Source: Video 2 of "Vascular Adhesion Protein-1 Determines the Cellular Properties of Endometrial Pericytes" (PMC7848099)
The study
The authors isolate SUSD2+ perivascular cells (pericytes) from human midluteal endometrial biopsies, culture them, and use siRNA to test what vascular adhesion protein-1 (VAP-1, gene AOC3) does in them.

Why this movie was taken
It is part of a scratch assay comparing pericytes given non-targeting siRNA (film 1a) with pericytes given AOC3 siRNA (film 1b). By file order this is probably 1b, AOC3 siRNA, but no label in the frames confirms it. At 48 h after transfection the monolayer was scratched with a pipette tip, washed, and kept in 2% serum medium with HB-EGF. Single panel, transmitted light, no fluorescent marker. Red numbers and lines are manually tracked cells and their paths (ImageJ MTrack), not a stain. One image every 10 min; printed clock in h:min, 00:00 to 16:30. Scale bar 100 µm.

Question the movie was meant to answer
How do pericytes at the edges of a scratch move over time, how far and how fast, under this siRNA treatment?

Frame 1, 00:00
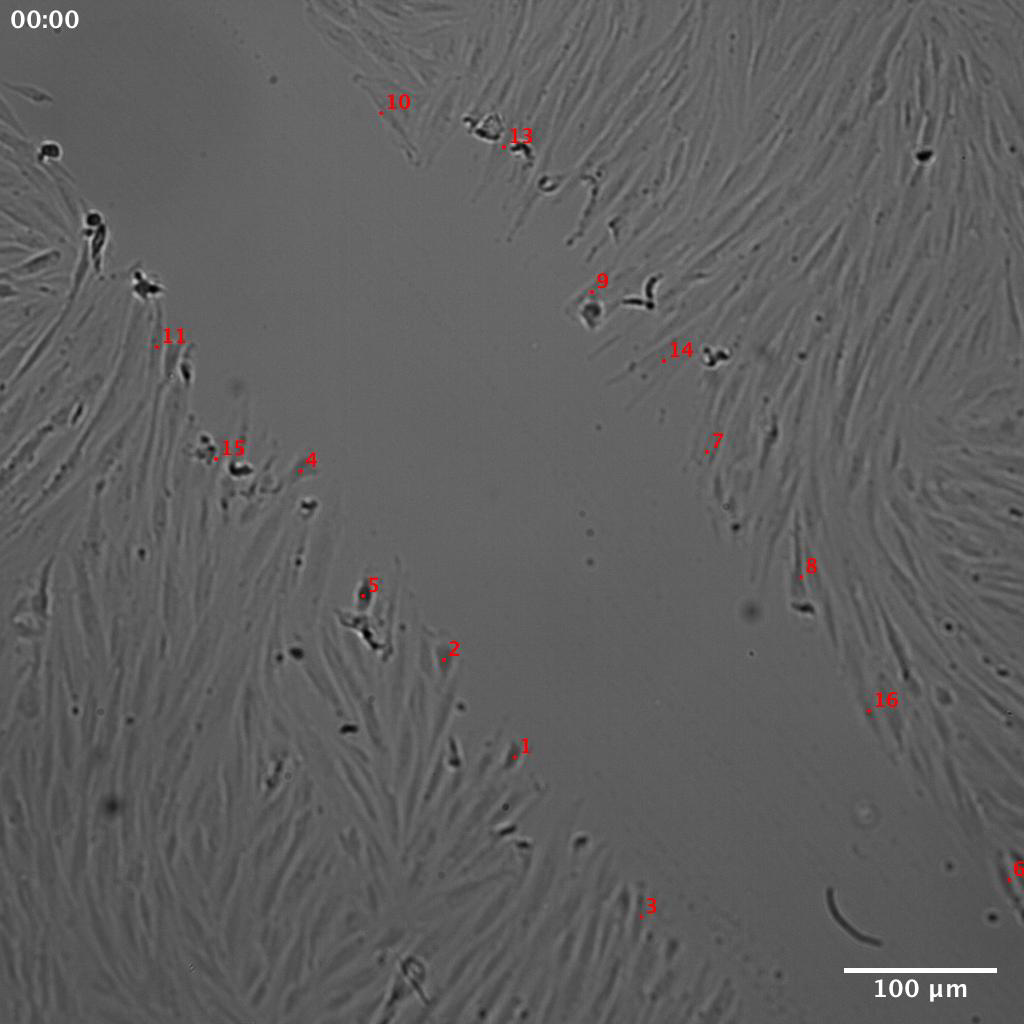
These are human endometrial pericytes, SUSD2+ cells that in the tissue wrap small vessels and support their walls, grown here as a flat sheet. The elongated cells lie side by side in streams, as contact-guided mesenchymal cells typically do. Scratching removes neighbours on one side, and in other mesenchymal cells the freed edge then polarises: actin pushes a lamellipodium into the space, new adhesions grip the substrate, and myosin pulls the rear forward. HB-EGF, an EGF-receptor ligand, should promote this, while 2% serum probably limits the contribution of division. VAP-1 is an amine oxidase best known for helping leukocytes bind endothelium; the experiment asks whether pericyte motility depends on it. If this is the AOC3 siRNA film, the effect can only be judged against the control, and knockdown is not visible here.

At 00:00 the wound is fresh: a cell-free corridor, roughly 200 µm wide, separates two dense sheets. Many edge cells already point their tips into it, but others, toward cell 16, lie nearly along the margin, so this orientation is probably inherited from the sheet. Dark, compact bodies along both edges are probably cells damaged or detached by the tip. The numbered cells mark starting positions; no migration can be inferred yet.

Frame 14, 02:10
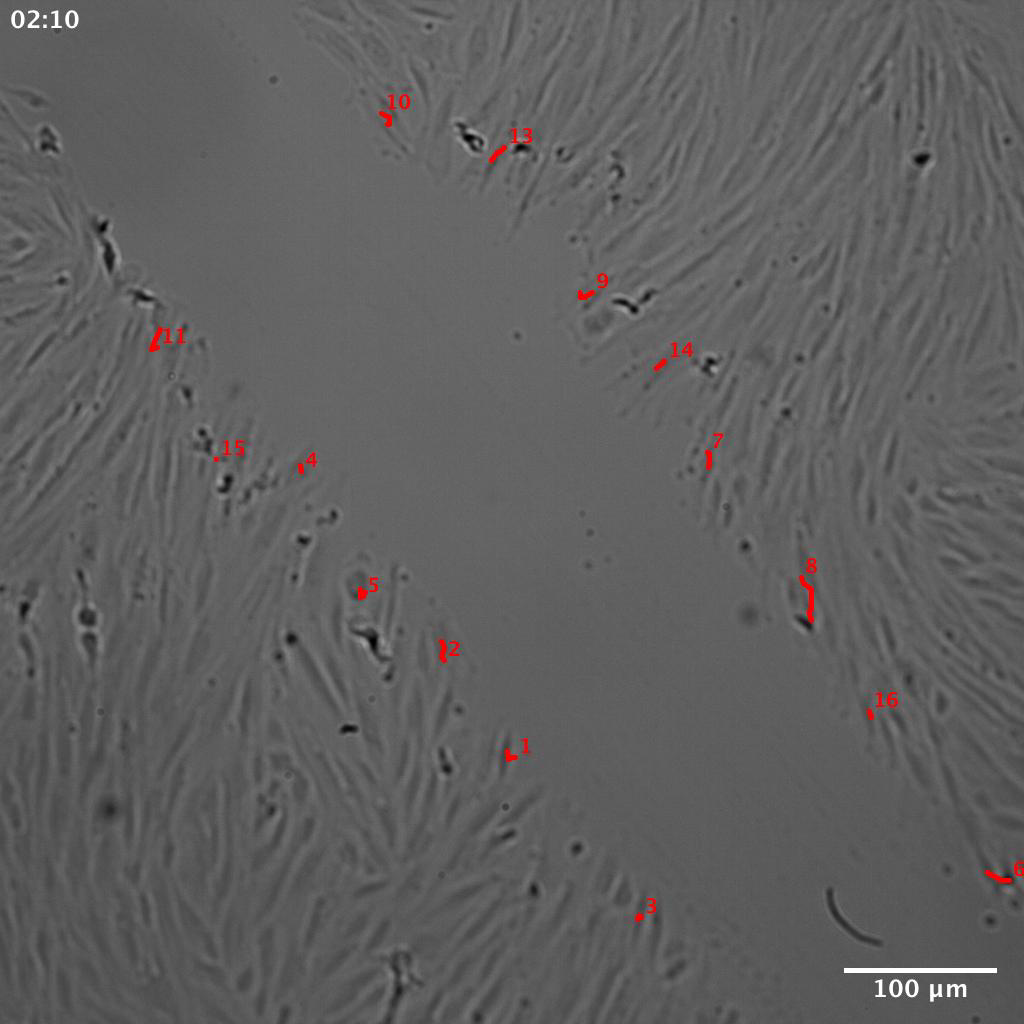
The freed edge is mostly re-anchoring and reorganising rather than closing the wound: after two hours the corridor is almost as wide as at the start. Most tracked pericytes have shifted only a few to about 12 µm, and cell 15 has not measurably moved. Cells 13 and 14 edge into the gap, and cell 6 advances about 15 µm. Cell 8 covers nearly 30 µm, much of it in the first hour, but largely along the margin, so neighbour alignment probably still guides it more than the open space does.

The compact body beside 9, and cell 5 across the gap, flatten and grow paler, with a thin skirt spreading around the former. This suggests adhesion and actin-driven respreading after the scratch, so at least some compact edge bodies I called probably damaged or detached were recovering cells.

Deep in the sheet behind 15, a pericyte divides despite the low serum. It draws in from a spindle to a rounded body by 01:50, keeping tapered tails at both poles that look like retraction fibres, and by 02:10 a furrow has pinched it into two bodies lying along its former long axis.

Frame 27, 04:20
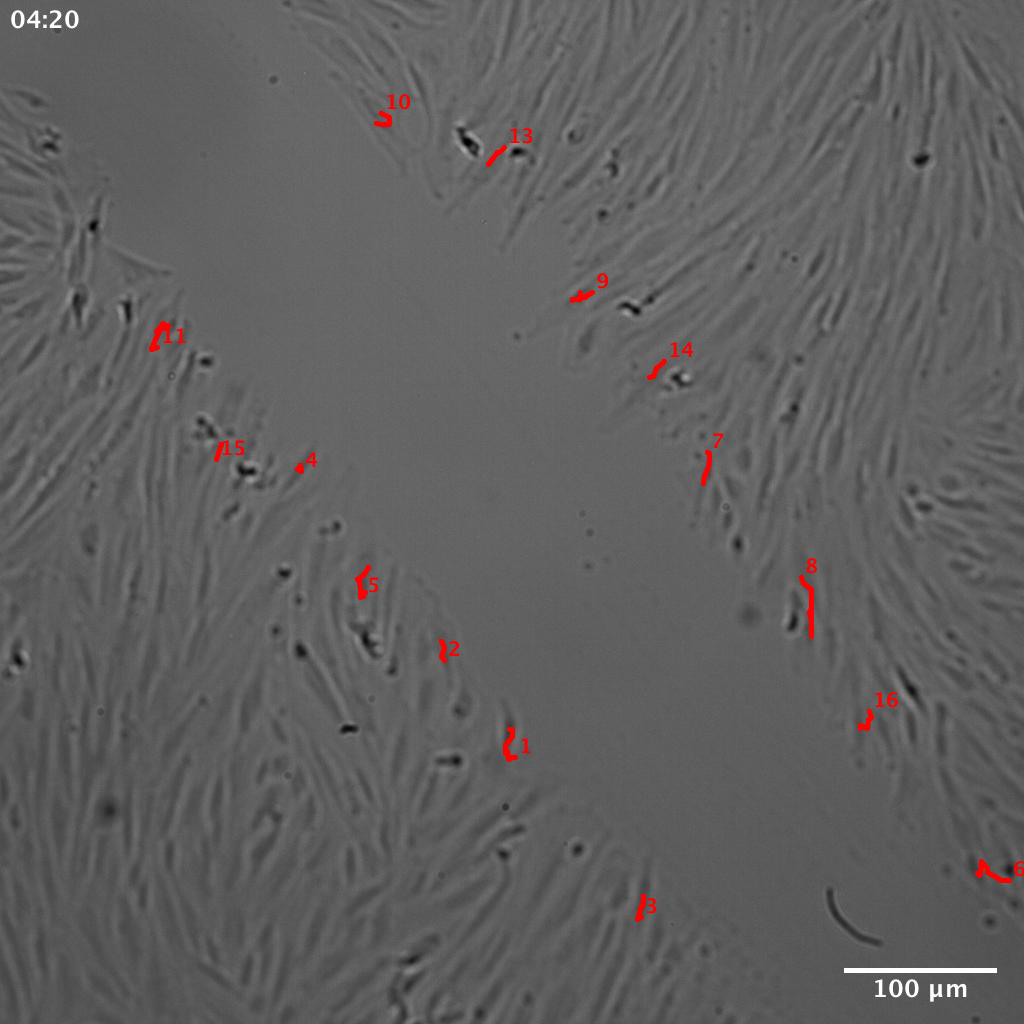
The edge pericytes have begun to protrude into the wound, but their bodies mostly stay behind, so the corridor remains wide open. Near cell 11, a compact edge cell flattens after about 03:00 into a triangular sheet with one corner pulled out into the gap. Processes beside 10 and 13 lengthen, and one near 9 reaches out as a fine tip. This is probably actin-driven extension testing the substrate before adhesions bear enough force to haul the body forward.

The compact body beside 9 has elongated like its neighbours, supporting the respreading idea. Cells 1, 3, 5 and 15 shift roughly 10 to 20 µm, often oblique to the gap. Cell 15 makes its move by 03:20, then pauses, while 2 and 4 scarcely move and 6 backtracks, so motion is intermittent and poorly coordinated.

The two daughters behind 15 turn pale and flatten within 10 to 20 minutes, end to end in the place their mother occupied. In other cultured cells, daughters respread along retraction fibres into the mother's footprint (PMC7614879), and that would keep the sheet's alignment intact through a division.

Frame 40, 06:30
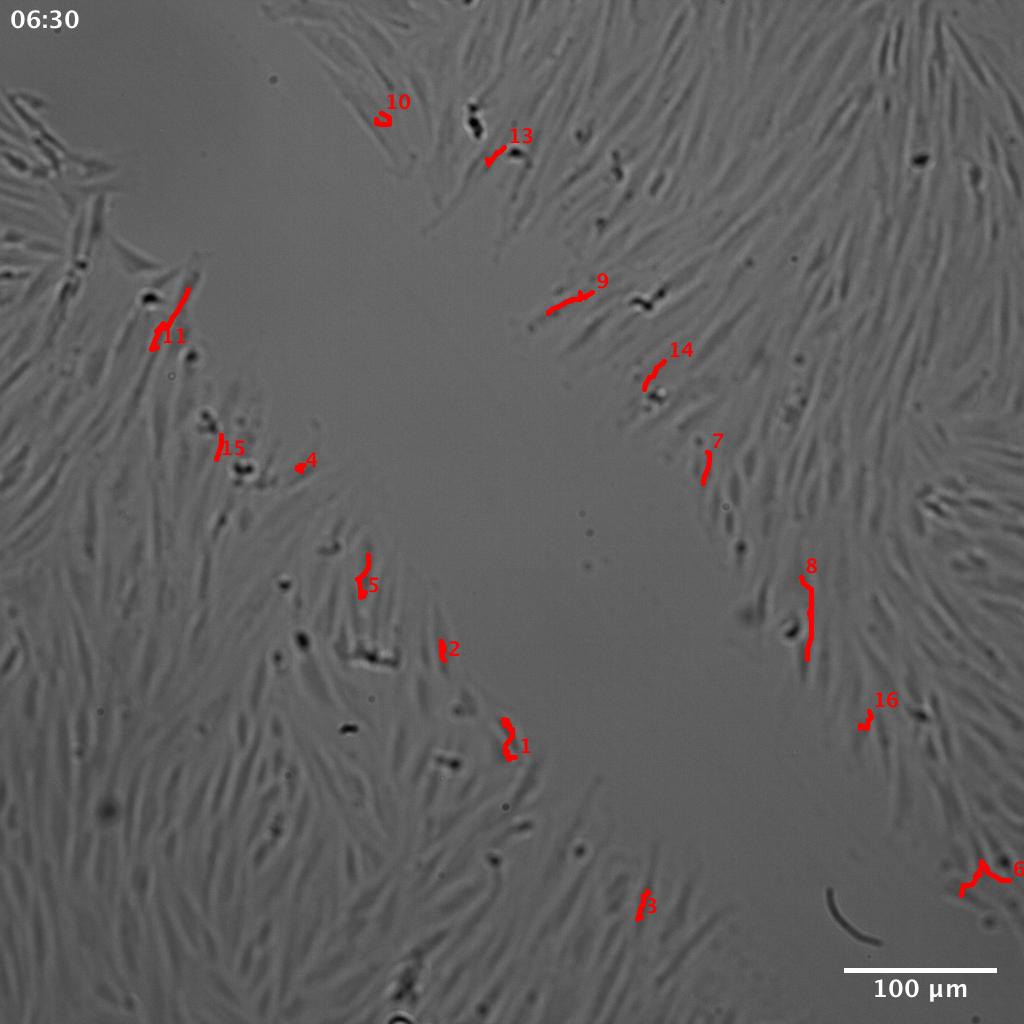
Some edge pericytes now move their bodies into the wound rather than only probing it, though the corridor stays open. Cell 9 shows the sequence best: its body advances about 17 µm along the line of its earlier fine process, and the gap between body and tip shrinks. This supports the idea that a tip first anchors, then contractile actomyosin pulls the body after it. Cell 11 moves about 27 µm into the gap, steadily after about 05:00, and 6 reverses its retreat with a gain of nearly 20 µm. New processes fan out around 3. Beyond 11, untracked cells of the same sheet begin to lean out into the corridor. Cells 2, 4, 7, 10, 13 and 16 barely move, while 8 still follows the margin, so advance depends on individual cells rather than a coordinated sheet.

In the sheet behind 16, a cell rounds by 05:00, splits in two at 05:20 and flattens by 05:50, a second clear division. Between 11 and 15, another cell rounds up beside a compact edge body that was already there. By 05:20 the rounded cell has flattened, while the compact body persists and drifts toward 11. Mitosis or a transient loss of adhesion could explain that one, because daughters cannot be told from the attached body.

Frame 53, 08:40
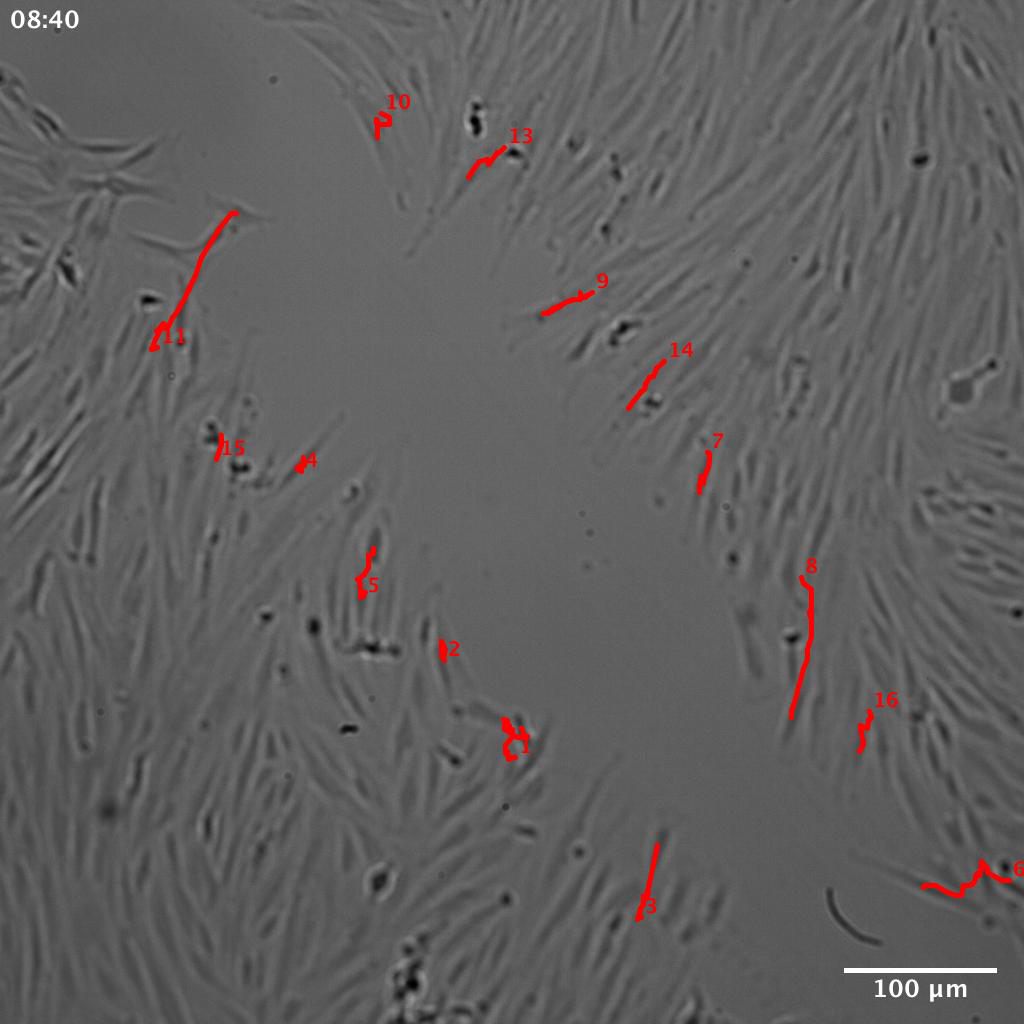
Pericyte advance now comes in bursts, with a few leaders breaking out while the corridor stays open. Cell 11 travels almost 60 µm into the gap, over half of it in the 40 minutes after 07:40, then stops with a broad, branched front. Farther along the same margin, beyond 11, several untracked spindles also push roughly 50 µm into the corridor side by side, so this stretch of the edge is the first to advance as a group. Cell 3 hardly moves until 08:00, then gains roughly 30 µm along the line of a process extended earlier. This fits the anchor-then-pull sequence proposed for 9, with sudden release of rear adhesions probably setting the pace of each burst.

Cell 8 does most of its roughly 40 µm before 07:40 and now angles into the gap rather than along the margin. Beside it, a spindle slides out of the sheet toward the gap. Cell 6 also gains about 25 µm, whereas 9 stalls and 1 doubles back. Cells 2 and 15 stay put, so protrusion or open space alone does not ensure translocation.

Behind 13, a cell rounds at 07:20 with a tail still attached and cleaves in two at 07:50. Deep in the sheet opposite 11, another draws in from 08:20 to a swollen, tethered body by 08:40, probably also entering mitosis.

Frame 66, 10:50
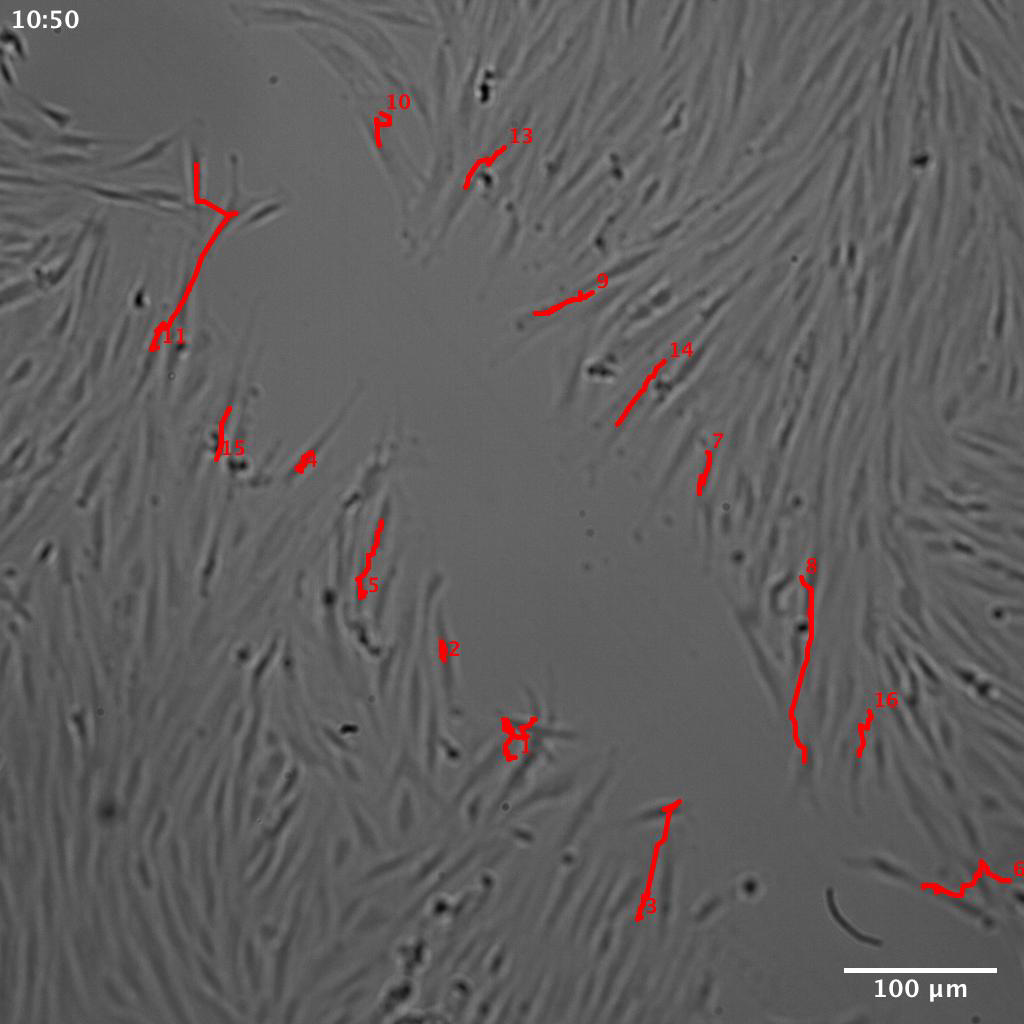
The leaders that broke out are losing a consistent direction, so the corridor remains open. Cell 3 gains about 30 µm, pulling clear of its neighbours by 09:20, then turns across its former path and stretches at both ends by 10:10. Without neighbours to align it, two opposing protrusions probably compete for traction. The track of 11 turns aside at 09:30 and then runs along the corridor, just as a second spindle comes up beside the leader. Another spindle remains at the leader's former front, so the same cell may not have been followed. Cell 8 advances nearly 30 µm but curves back along the margin, and cell 1 moves little beneath radiating processes. Cells 5 and 15 gain about 20 µm each; 2, 7, 10 and 16 scarcely move.

Division is now adding cells at several places at once. The swollen cell opposite 11 pinches in the middle at 09:30, becomes two bodies at 09:40 and flattens by 10:00, so it was in mitosis and not dying. Just behind 9, a rounded cell at 10:10 is two-lobed by 10:30, then two flattening bodies; a similar pair appears between 7 and 8 at 10:10. Other pairs form within both sheets, so most of this growth lies behind the edge.

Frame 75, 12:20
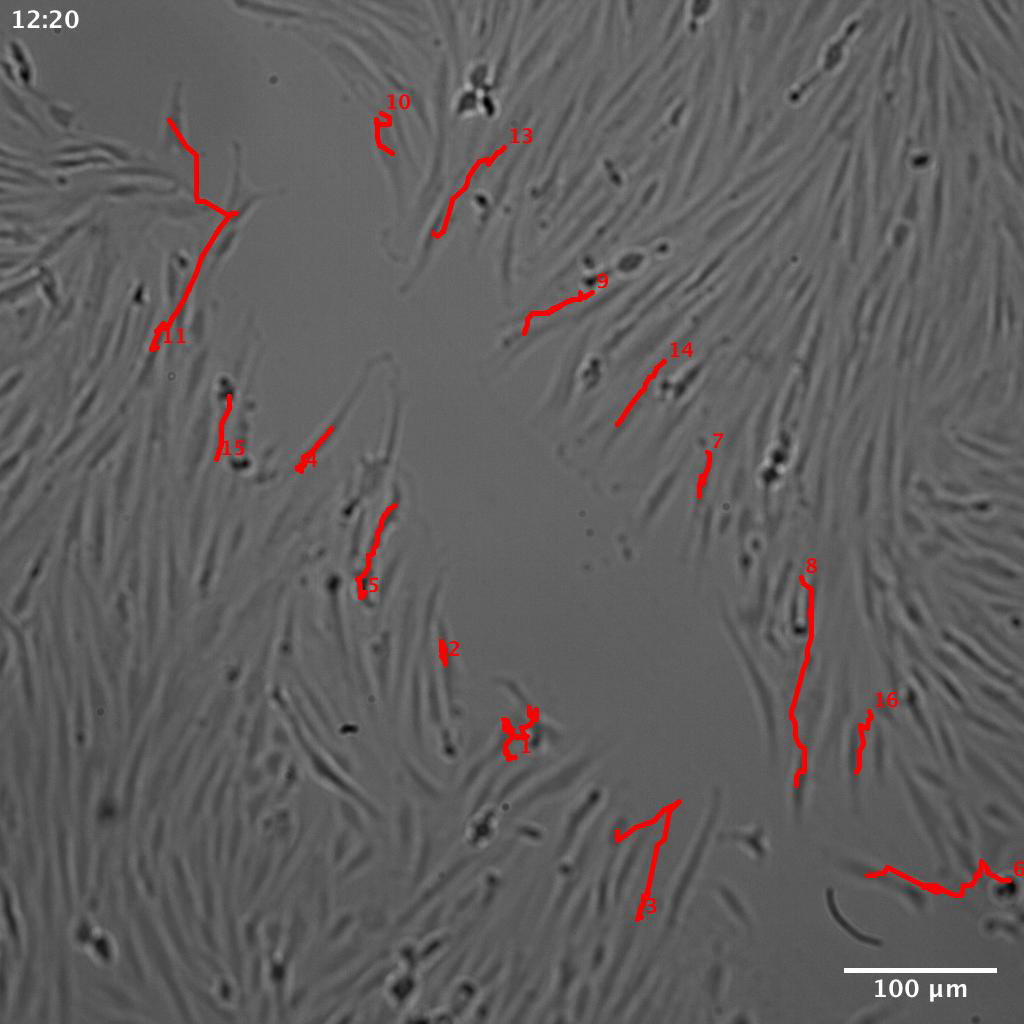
The edge pericytes still advance as individuals, and open space does not hold them in the wound. Cell 3 reverses roughly 45 µm toward its own sheet, mostly by 11:40, cancelling much of its breakout; its sheet-facing protrusion probably won the traction contest. Cell 6 instead jumps over 20 µm into the gap by 11:00, then slows, consistent with abrupt rear release. Cell 13 gains about 35 µm and 4 about 20 µm behind its long process, supporting anchor-then-pull. Their opposing tips are now only about 40 µm apart, the narrowest point of the upper corridor. The tip of 4 also bends over to meet a process from a neighbour ahead of 5, forming an arch by 12:10. Cells 2, 7, 10 and 14 barely move.

An isolated round cell between 3 and 6 moves into the gap and grows branched processes by 12:20, so it is viable and respreading.

More cells round within the sheets, some with beaded tails like retraction fibres, and several visibly divide: one deep in the sheet behind 14 becomes two by 11:50, one beside 14 becomes two-lobed at about 12:00, and one behind 7 does so at 12:20. Another behind 9 is still rounded.

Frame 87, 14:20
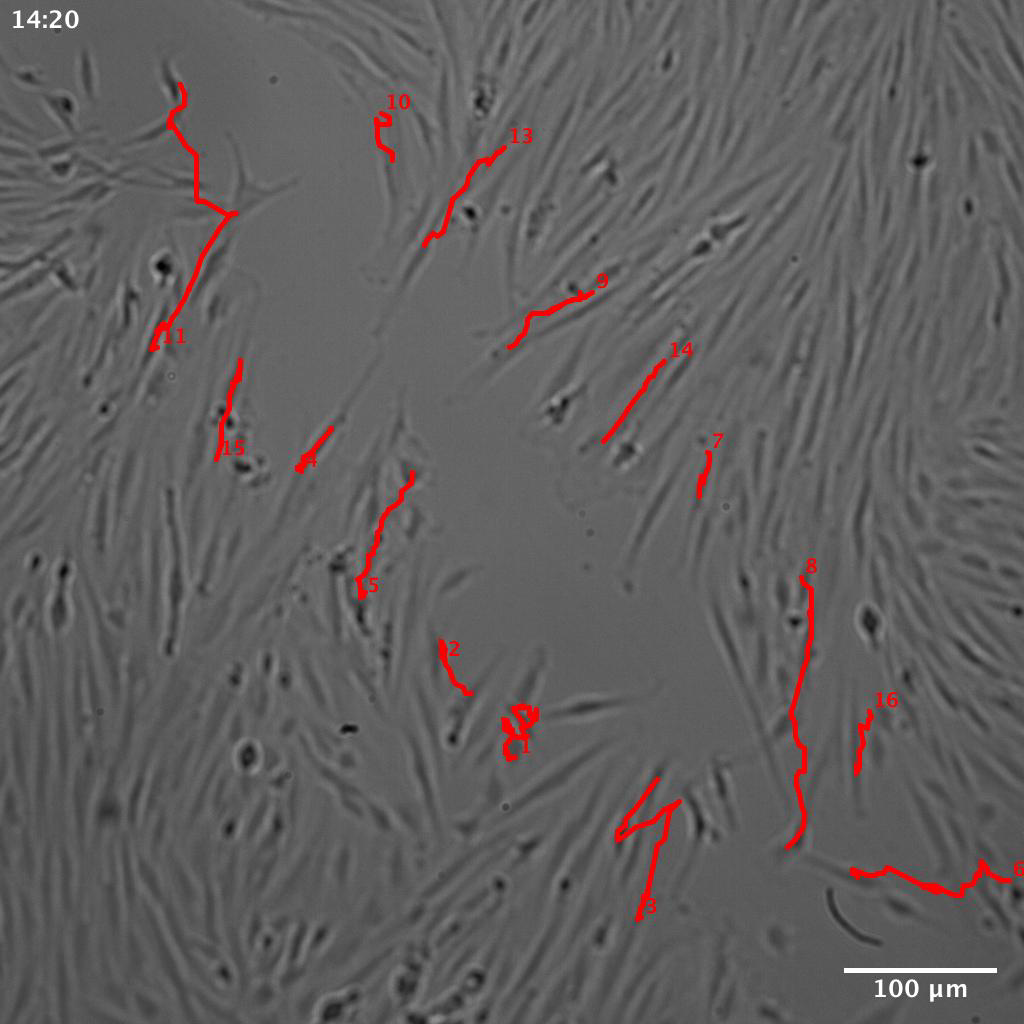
Single pericytes are beginning to span the wound before the sheets meet. The process of 13 extends about 30 µm toward that of 4, whose tip stays where it was, and from 13:50 the two form an almost continuous strand, with only about 10 to 15 µm between the tips. The body of 13 gains about 11 µm and 4 none, so protrusion outruns translocation. In the lower corridor, the once-isolated round cell stretches into a spindle beyond 3, and after 14:00 a thin process from a cell beside 8 reaches toward it.

Cell 3 turns again after about 12:20 and travels nearly 50 µm gapward, so its sheet-facing protrusion won only briefly. Cell 8 advances about 40 µm along the margin, meeting the front process of 6 by 14:00. Cell 2, almost stationary for 12 hours, moves about 25 µm, showing that it was competent but probably held by adhesions or neighbours. Cell 1 only circles, while a compact neighbour stretches into a spindle pointing into the gap.

The neighbour that had reached 4's tip shows that division interrupts bridging. It withdraws its long process and rounds by 13:10, pinches at 13:40 and is two flattening bodies by 14:00. The cell behind 9 likewise splits by 13:10.

